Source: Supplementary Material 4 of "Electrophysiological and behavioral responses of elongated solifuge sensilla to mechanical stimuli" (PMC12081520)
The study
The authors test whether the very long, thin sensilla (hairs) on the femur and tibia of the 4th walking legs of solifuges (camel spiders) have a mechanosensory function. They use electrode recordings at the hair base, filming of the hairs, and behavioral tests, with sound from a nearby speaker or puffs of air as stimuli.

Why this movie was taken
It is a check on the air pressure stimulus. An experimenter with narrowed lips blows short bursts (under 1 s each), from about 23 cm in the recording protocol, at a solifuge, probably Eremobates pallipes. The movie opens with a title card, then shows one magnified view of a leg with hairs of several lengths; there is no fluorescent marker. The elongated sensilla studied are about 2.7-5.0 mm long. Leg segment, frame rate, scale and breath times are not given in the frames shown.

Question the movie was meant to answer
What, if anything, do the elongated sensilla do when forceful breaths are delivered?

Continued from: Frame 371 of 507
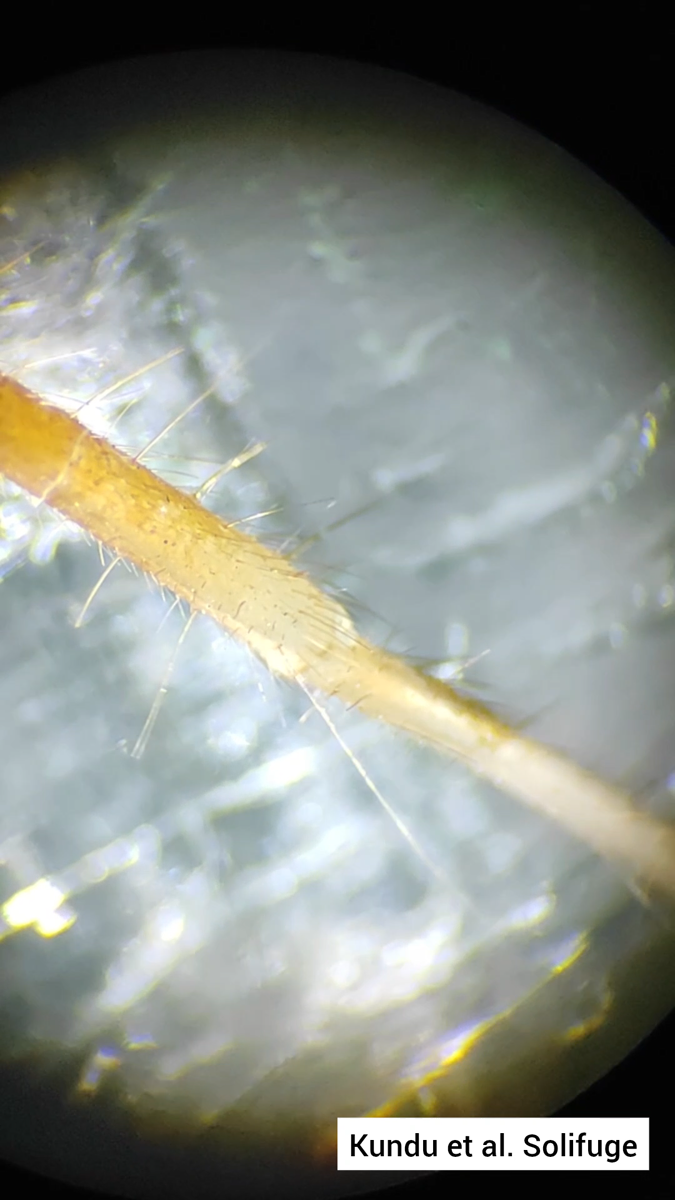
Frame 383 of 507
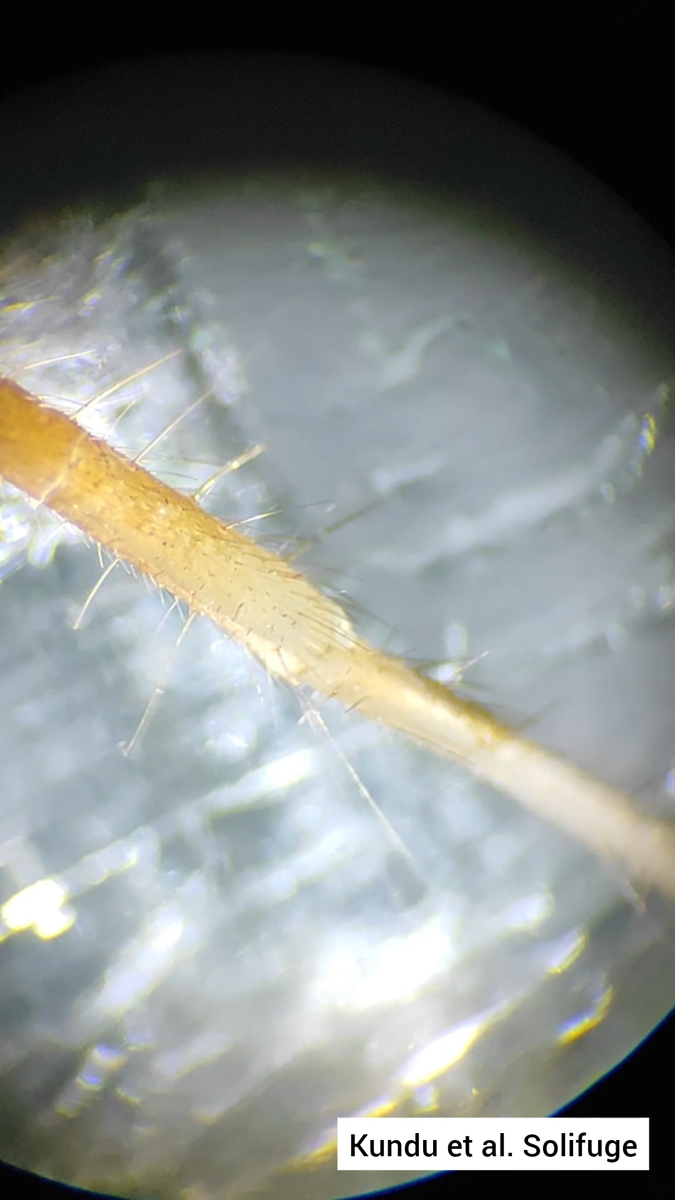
The elongated sensilla take a brief surge, recoil, and are pushed over again within about a dozen frames, so the sockets reset the shafts quickly once drag falls. The lower shaft turns faint and leans almost 10 degrees farther toward the leg tip at 372 and 373, and is still strongly slanted at 375. It then steepens steadily to 379 and stays there through 382. Its opposite partner reappears at 378 to 380, fades at 381 and is gone by 383, when the lower shaft slants again to about its 371 tilt. This is probably a new burst, though a lull within one breath would look similar.

The return is incomplete: the lower shaft stops about 4 degrees short of the stance it reached in earlier, longer pauses, so the next push arrives before the slow part of recovery. This pause is therefore too short to test for overshoot.

The mid-length hair is blurred and swings widely during the surge, is crisp during release and moves again at 383, so it follows the same loading. The lighting shifts around 377, but the stout bristles are nearly steady, so the recoil is real.

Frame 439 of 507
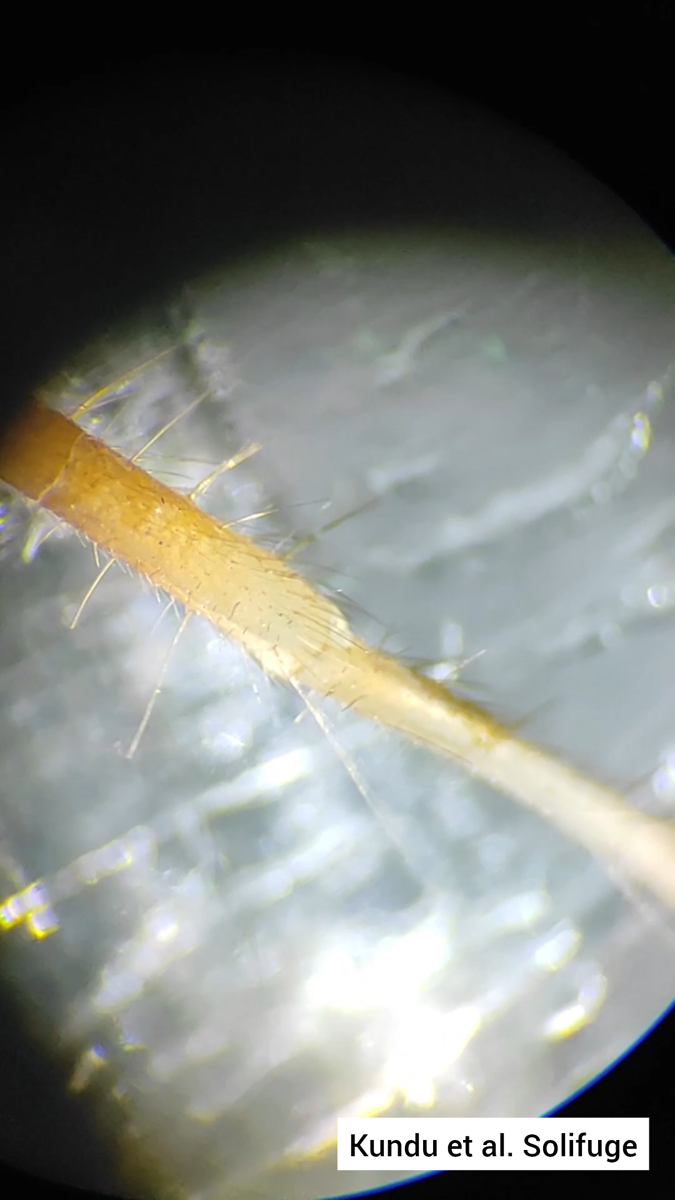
The elongated sensilla go through two more cycles of loading and recoil, and the sockets still return the shafts late in the series. The lower shaft is slanted toward the leg tip at 392, with the mid-length hair blurred too, so the burst suspected at 383 was still pushing. By 400 the lower shaft is steep and its opposite partner is back. It then creeps about 3 degrees more upright by 411, so this release lasts longer than the brief one around 381 and is more likely a true pause between breaths.

At 413 a short push throws the lower shaft over again within one or two frames. It eases through 420 and is released by 421 to 426, with the partner back in view at 422 to 424. From 427 a further push builds gradually: the shaft is broken or doubled at 430 and a cleaner line at 439, with the partner gone. During the short push at 413 to 419 the lower shaft tilts nearly as far as usual while the mid-length hair tilts only 1 to 2 degrees, so the longest hair seems to respond strongly to a flow that barely moves its shorter neighbour, unless the jet was aimed differently.

One upper-side hair I grouped with the stout bristles also moves: it swings by a few degrees about its base at 392 and 430, smearing its fine outer part, and is sharp at 402 and 411.

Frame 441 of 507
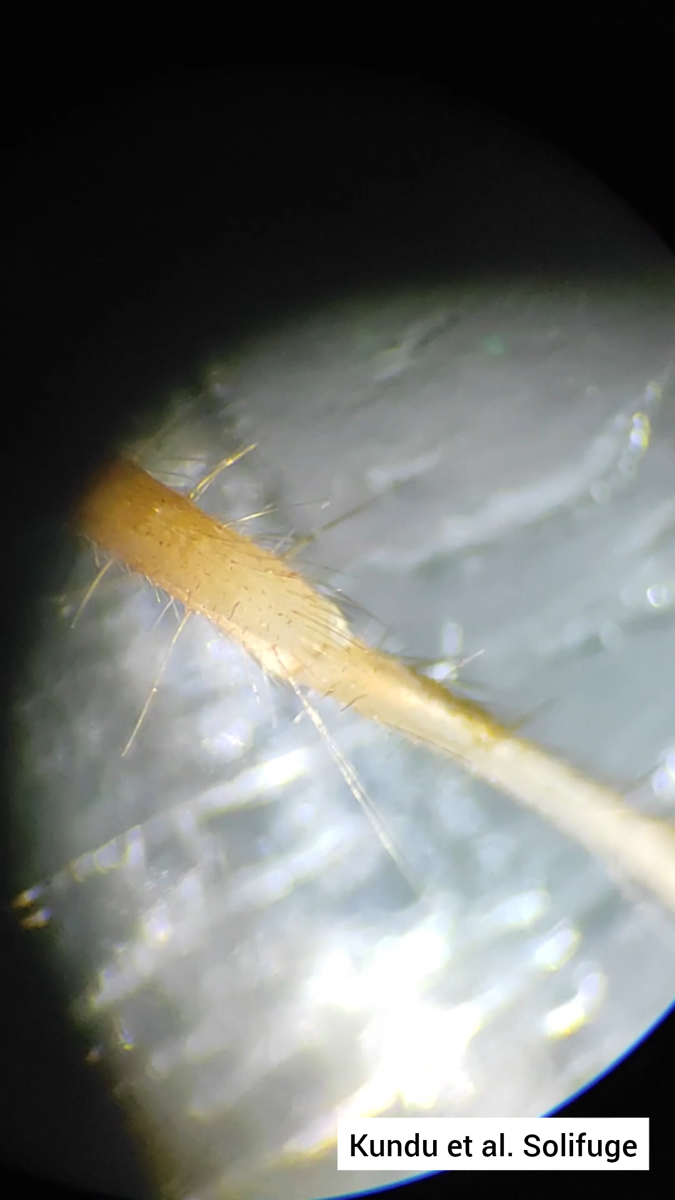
The lower elongated sensillum stays loaded toward the leg tip and quivers there, with no recoil over these two frames. Its shaft is faint and uneven at 439 and 440, then at 441 shows two close outlines along much of its length. It may also stand very slightly steeper, but by no more than the quiver itself, so this is not release. The opposite long shaft remains out of view, which fits the same breath still pressing on both.

The mid-length hair farther up the underside, slightly split near its tip at 439, is a cleaner single line by 441 at almost the same angle. Drag on this shorter hair has probably steadied while the longer, more compliant one still responds to small fluctuations, although blended video frames could mimic that difference. The leg and stout bristles still in view hold their angles. Bristles nearer the body vanish only because the edge of the optical field crosses them, so they have not been deflected.

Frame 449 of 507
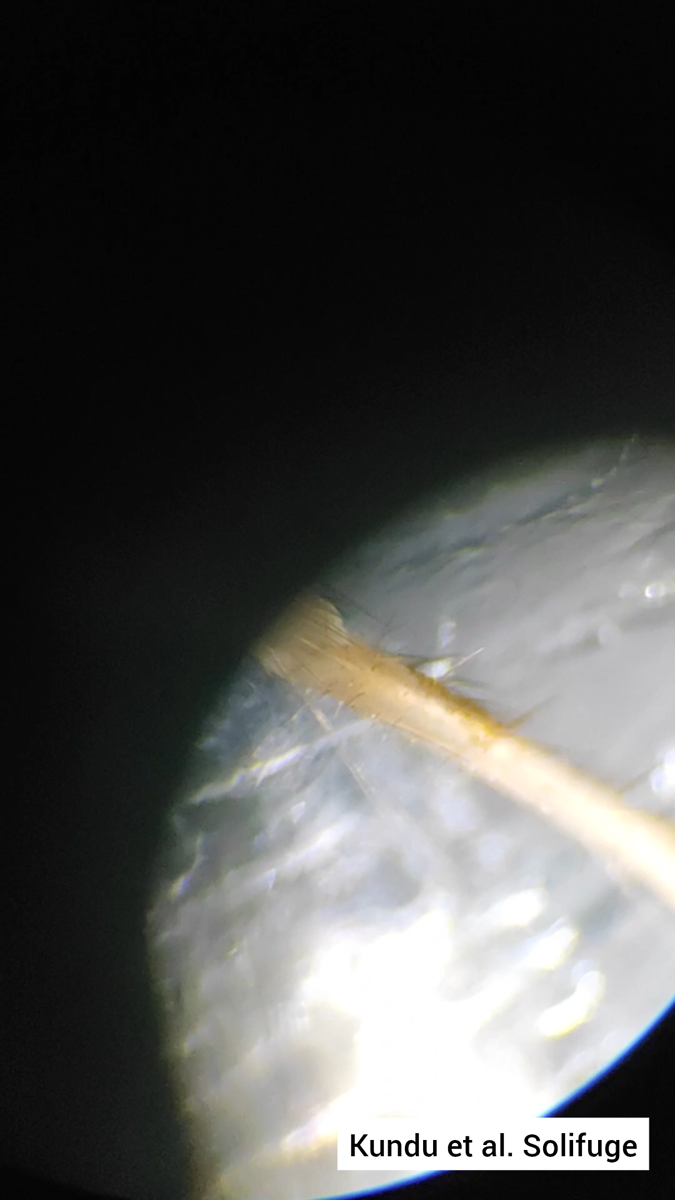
The lower elongated sensillum is still pushed toward the leg tip, and its socket shows no recoil, so the breath is probably still loading it. From 442 its shaft is fainter than at 441, and at 449 only a thin, pale length can be followed below the joint. Its slant stays close to the 441 tilt, perhaps slightly farther over, but by no more than its earlier quiver. Continued vibration could explain the faintness, but light is also being lost across the field, so the fading does not show a stronger or weaker load.

The short bristles around the joint keep their angles, and the leg itself stays in place. The mid-length hair is lost as the dark edge of the optical field sweeps along the leg, and the region of the opposite long shaft is reaching that edge too. Their disappearance therefore says nothing about deflection, and the comparison between hair types is mostly gone. A later release could be judged only from the lower shaft.

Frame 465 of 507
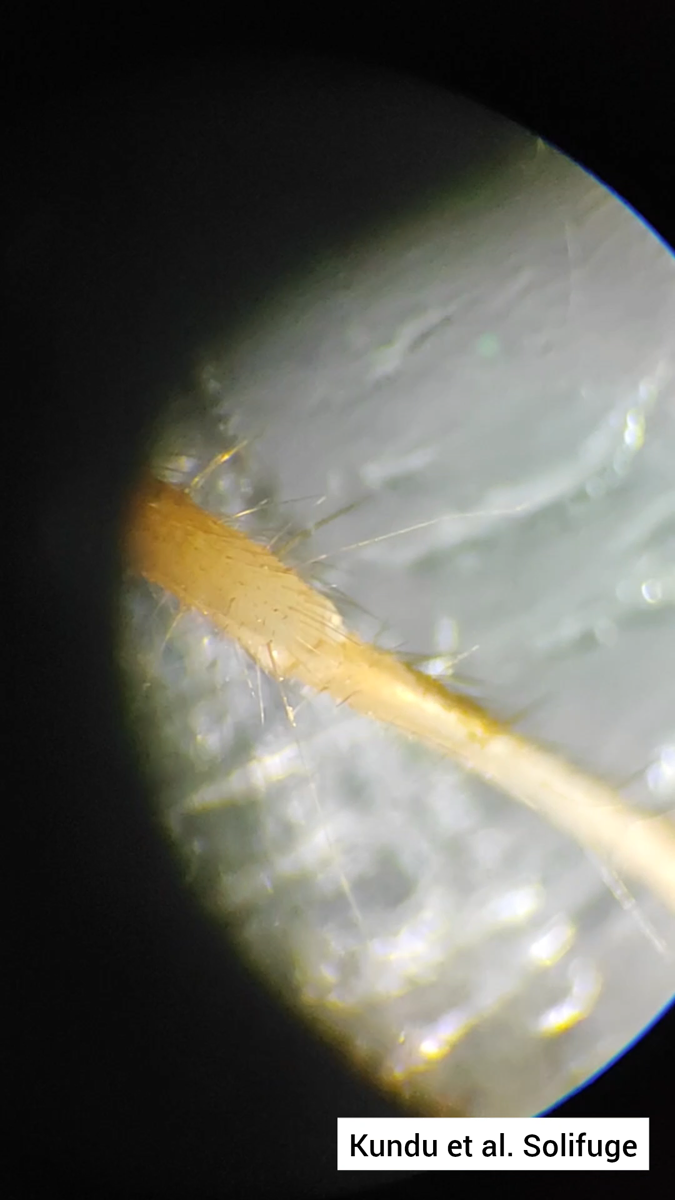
The elongated sensilla stay loaded a little longer, take a last surge, and are then released, so the sockets still spring back this late in the series. Below the joint, the lower shaft turns faint and leans about 6 degrees farther toward the leg tip at 452, then returns by 457 to about its 449 tilt and sharpens into a long line. From there it swings steadily back, clearly steeper by 460 and close to upright by 465, while the leg and the bristles near the joint hold still. The swing takes about eight frames, much slower than the abrupt return at 124 to 126, so the breath probably faded instead of stopping. Its outer part fades at 465, and its angle is still a few degrees short of the stance seen in long pauses.

A long, thin shaft on the opposite side becomes visible at 461 to 462 and persists at 465, most likely the returning partner. The tissue-free area it crosses was already lit at 460, so its appearance is not just the field edge moving away. Its return just after the lower shaft's main swing fits one drop in drag unloading both hairs. Shorter underside hairs are visible again too, restoring the comparison I thought was lost.

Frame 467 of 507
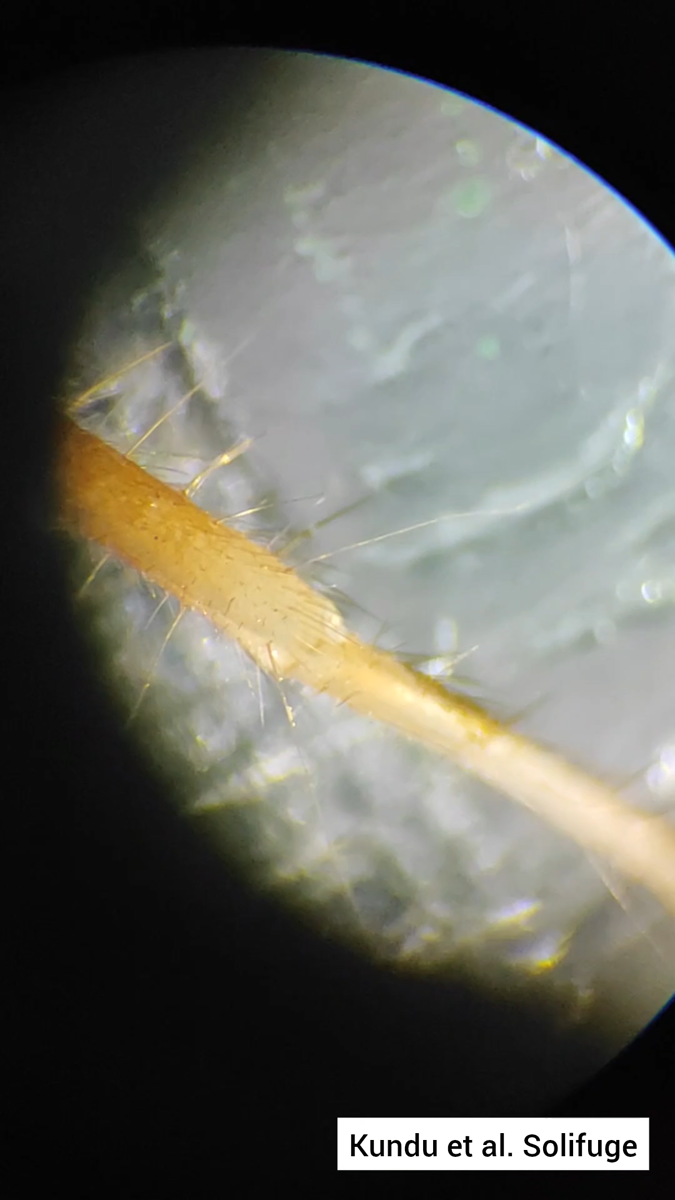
The elongated sensilla are in the slow last part of their release, so drag on them is probably low while the sockets bring both shafts the final degrees toward rest. The lower shaft steepens by about 1 degree from 465 to 467 and is still a few degrees short of the stance seen in long pauses, and the opposite long shaft shifts by less than half a degree in the direction it takes in earlier recoveries. The lower shaft grows fainter, but the lighting shifts at the same time, so this does not signal a new push. Neither shaft visibly overshoots or swings back, which agrees with a well-damped hair, though two frames are a short test.

The mid-length underside hair is uncovered again as the field edge moves toward the body, and it appears as a single crisp line, as expected in calm air. A slender hair under the narrower segment looks broad at 465 and thin at 467 at a similar angle while the illumination sweeps across it, so its changed width says nothing about flow there.

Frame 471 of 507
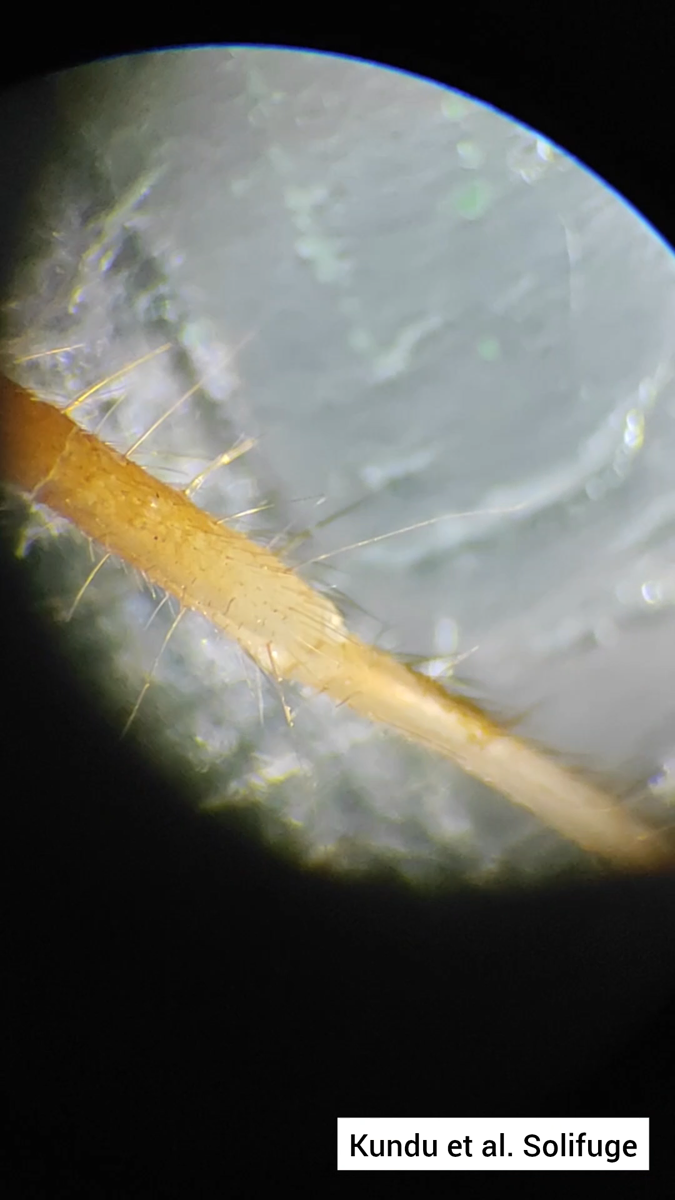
The elongated sensillum on the upper side finishes settling through 471, so its socket is probably holding it near rest with little drag on it. Its thin shaft turns by about another half degree to 470 and then stops, completing the slow tail that follows the main recoil, while the leg and stout bristles hold still. The mid-length underside hair remains a single crisp line at its earlier slant, which agrees with a lull between breaths or the end of the series.

The upper-side hair with the fine outer part is sharp again from base to tip, as in the earlier release, whereas during breaths it swung a few degrees and smeared. It therefore responds weakly to the same flow.

The lower elongated sensillum can no longer be followed, and the slender hair under the narrower segment disappears by 471 as the dark field edge crosses that area. Neither loss shows deflection.

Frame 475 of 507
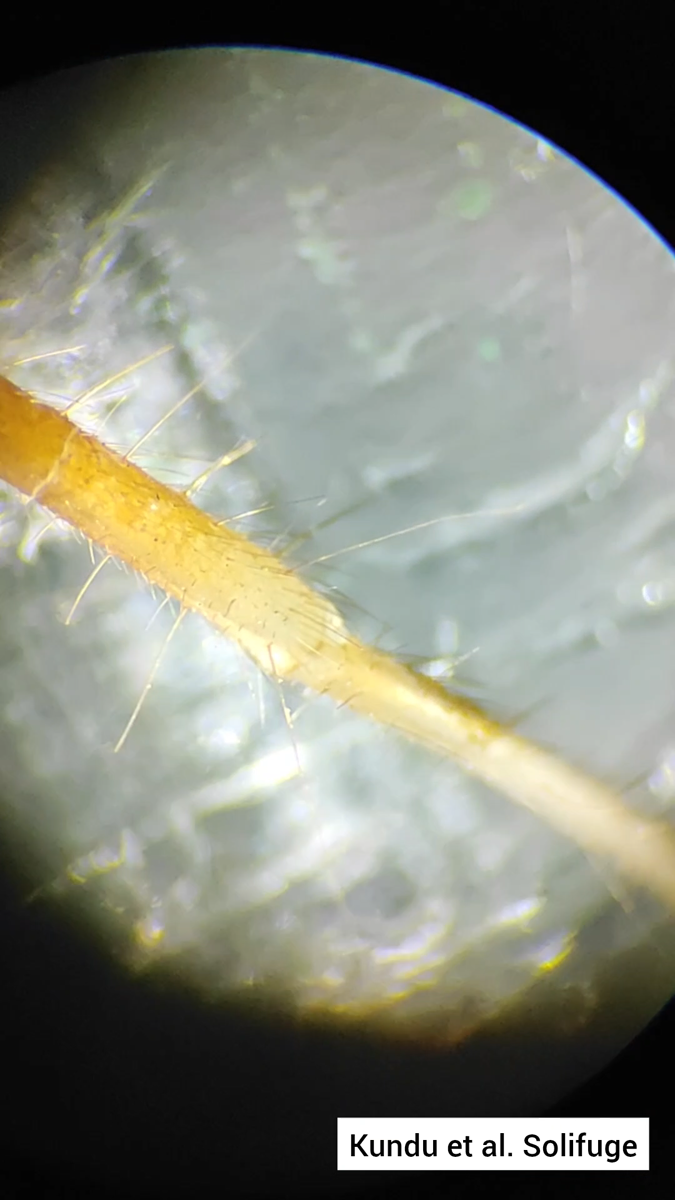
The elongated sensilla remain in their released posture, so this still looks like a lull, with the flexible sockets holding the shafts near rest and little drag on them. The upper long shaft keeps its angle and reach through 475, and the stout bristles and leg do not move. The mid-length underside hair is uncovered to its tip as the field edge retreats, and it is straight and single at an unchanged slant, without the doubling it showed during breaths.

A fine, steep thread beneath the joint continues past the tip of a stouter bristle and holds its position from 472 to 475. This is probably the lower elongated sensillum in its upright stance, visible again against brighter background, although it could be a thin extension of that bristle. If so, my last note lost it to poor contrast, and both long shafts have recovered together. Their stillness also suggests that the earlier quiver needed moving air and was not spontaneous.

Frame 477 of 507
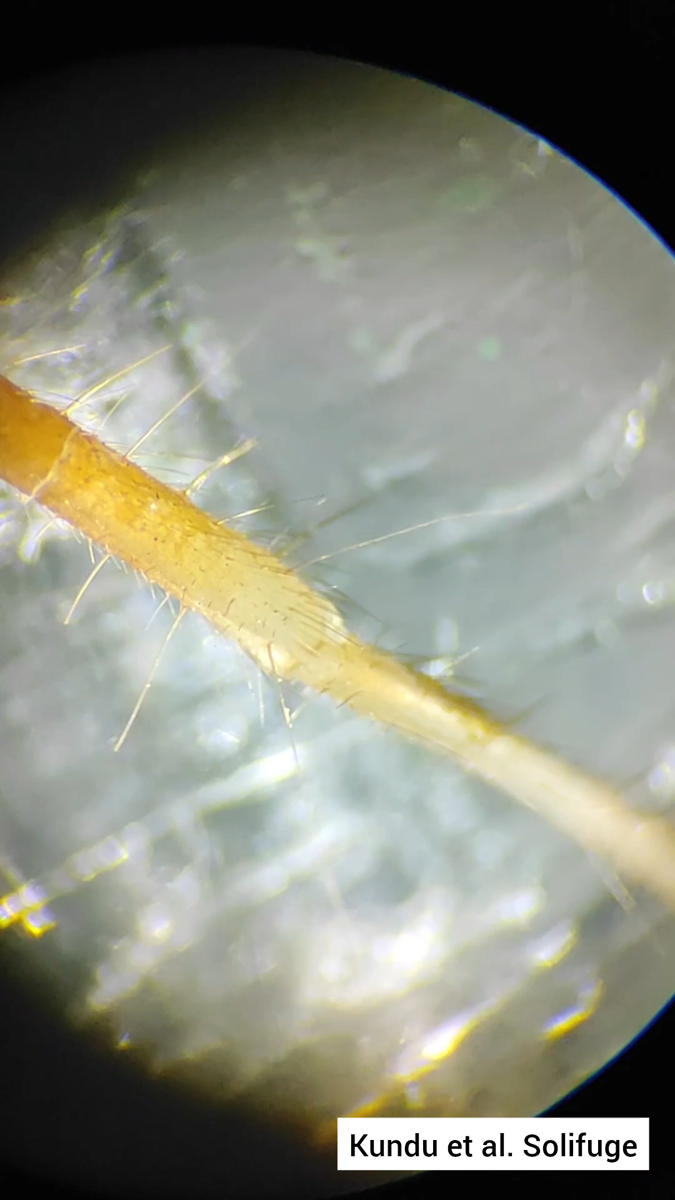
The elongated sensilla do not visibly move over these two frames, so drag on them is probably still low and their sockets are holding both shafts near rest. The upper long shaft keeps its angle and slight curve. The fine thread beneath the joint, probably the lower sensillum, keeps its steep stance and is only a little fainter. The mid-length underside hair stays straight and single, and the stout bristles and leg hold still. The large change beyond the leg is the lit field shifting, so it does not signal a new breath.

A pale, slender hair under the far part of the narrower segment can be seen again, probably the one I lost at 471. Its slant is steady, but it is too blurred to show whether it quivers. The continued stillness adds a little support to the idea that the quiver is driven by airflow, though the interval is too short to show that the breaths have ended.

